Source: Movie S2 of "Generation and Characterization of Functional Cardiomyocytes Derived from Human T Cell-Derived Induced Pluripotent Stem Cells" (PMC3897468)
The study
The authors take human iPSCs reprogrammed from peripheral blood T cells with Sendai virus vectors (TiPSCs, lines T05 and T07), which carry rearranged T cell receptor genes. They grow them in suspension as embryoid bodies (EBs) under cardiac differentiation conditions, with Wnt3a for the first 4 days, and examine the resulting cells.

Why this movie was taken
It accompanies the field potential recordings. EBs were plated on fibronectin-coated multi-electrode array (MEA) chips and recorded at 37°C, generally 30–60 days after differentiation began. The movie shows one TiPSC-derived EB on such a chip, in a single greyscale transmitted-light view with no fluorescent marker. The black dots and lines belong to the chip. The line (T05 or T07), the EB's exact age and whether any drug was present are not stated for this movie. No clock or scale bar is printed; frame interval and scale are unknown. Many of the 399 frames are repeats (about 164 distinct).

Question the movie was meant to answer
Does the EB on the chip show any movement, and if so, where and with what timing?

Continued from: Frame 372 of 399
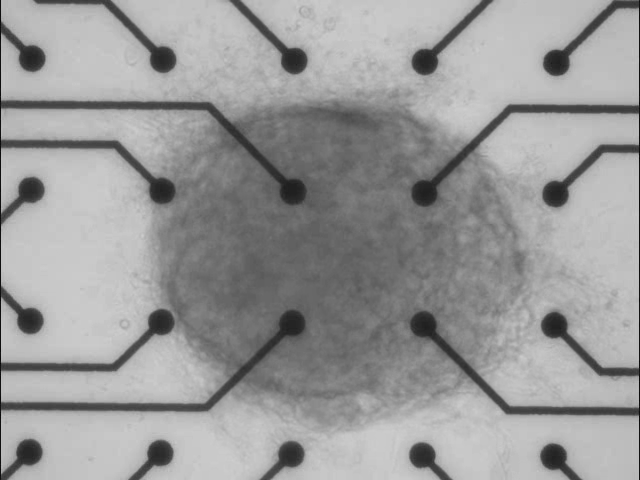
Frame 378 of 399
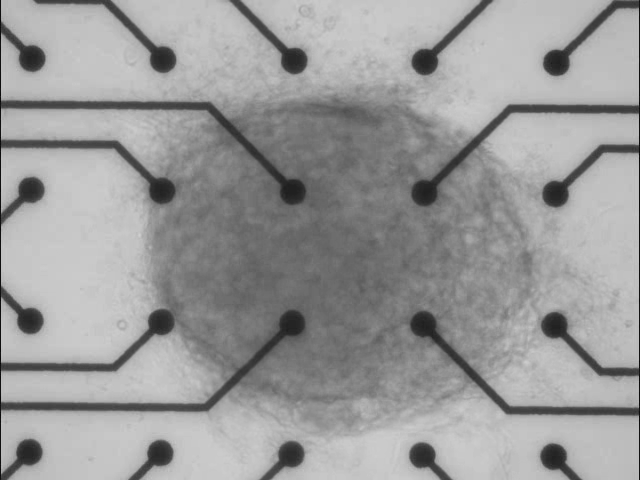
The embryoid body is now relaxing from its fourth contraction. It has given back about a quarter to a third of its shortening by frame 374, more than half by 376 and about four fifths by 378, as the thinner flank's texture reopens. The opposite edge also moves out and the dark fold shifts outward, so the recoil again involves the whole body.

Recoil follows onset by the same delay as in the earlier beats, and the four twitches share the same width at half height, about 12 to 13 frames. Their peak extents agree within a few per cent, with no strong-weak alternation. If cardiomyocytes generate the force, the long pauses probably let SERCA refill the sarcoplasmic reticulum and release channels recover, so each beat starts with a similar calcium store. Calcium is now probably falling and cross-bridges detaching, while stretched matrix and anchorage pull the tissue back. Whether it regains its full resting outline remains to be seen.

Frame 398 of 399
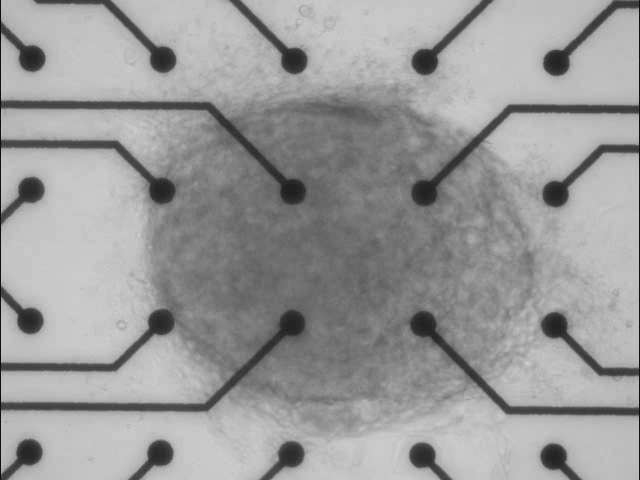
The embryoid body finishes its fourth recoil and ends the movie at mechanical rest. The thinner flank's rim moves out only slightly after frame 378, mostly by about 382, then eases very slowly through 398 with its texture open, so the small slow tail follows this beat too. The body has regained its resting outline to within a few per cent of the twitch, with no visible loosening, which answers the question left at frame 378.

Across the movie, four whole-body twitches come at intervals of about 103 to 107 frames, each with quick shortening, a hold, slower recoil and a long rest, and each shortening the body by about 5%. That fits a cardiomyocyte-rich tissue in which pacemaker-like cells probably set the rhythm, gap junctions recruit their neighbours, and calcium cycling switches force on and off. Movement alone cannot exclude external pacing, locate the trigger or give a rate in beats per minute; field potentials and cardiac markers would be needed to confirm the electrical source and cell identity.

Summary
The embryoid body behaves as one mechanically coupled, anchored tissue that twitches and recovers. It contracts four times, with onsets at frames 45, 152, 259 and 362. Each time it shortens within about four frames, holds near peak for about eight, and recoils over roughly the next eight. All four twitches last about 12 to 13 frames at half their height and reach the same extent: the long axis shortens by about 5% and the short axis by about 4%. A small slow tail, about a tenth of the shortening, follows every recoil, and the long pauses show no extra beats, whole or local. The body regains nearly the same outline each time (1, 115, 223, 327, 398), so its anchorage survives repeated pulling.

Cardiomyocytes probably generate the force. As known from other cardiomyocytes, pacemaker-like cells would reach threshold, gap junctions would spread the action potential, and calcium would let myosin pull on actin. SERCA and sodium-calcium exchange would then clear calcium, while stretched matrix and anchored cells restore length. This movie shows only the mechanical part.

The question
Yes, the embryoid body moves. All sides draw inward together around a nearly still point inside the body, while the electrodes stay fixed and the attached fringe is pulled along. The core shortens as well as the edges; the thinner flank travels furthest, partly because it lies furthest from the still point. The body is near peak shortening at about frames 49–57, 156–163, 263–270 and 366–373, against rest at 1, 115, 223, 327 and 398. Onset intervals are about 107, 107 and 103 frames, so the beating is near-regular. A spread of this size, about 2%, resembles the roughly 3% reported for spontaneously beating human iPSC embryoid bodies on electrode arrays (PMC6773847), but three intervals are few.

The movie answers clearly that there is movement, and where. It answers timing only in frames: beats per minute, the starting site and spontaneous versus paced beating remain unknown, and movement alone does not prove cardiomyocyte identity.

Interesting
1. Each twitch holds near peak shortening before recoil, for the same time in all four beats. This could reflect a long action potential plateau, slow calcium uptake by an immature sarcoplasmic reticulum, as known in human iPSC cardiomyocytes (PMC4586503), or staggered activation. The hold is certain, its cause is not. Simultaneous voltage and calcium imaging with force measurement, with and without SERCA inhibition, would separate these.

2. The dense core and the thinner flank shorten by similar fractions, about 6% along the long axis, and the flank shortens somewhat more across it. In all four beats the thinner flank also runs slightly ahead of the dense edge during shortening, by less than one image step. Contractile cells are probably widespread, but passive coupling could spread the strain, and the lead could mean earlier activation or a softer flank. Confidence is high for the shared shortening, moderate for the lead, low for its cause. Fast calcium imaging with multi-electrode activation times, then troponin T and vimentin staining of the same body, would test this.

3. Recoil ends in a small slow tail, yet the outline recovers. Viscous creep of tissue and matrix or lingering cross-bridges could explain it. Confidence is fairly high for the tail, which follows every beat, though image compression may exaggerate its last part, and low for its cause. Higher-speed imaging with a myosin inhibitor, plus passive stretch-release tests, could distinguish them.

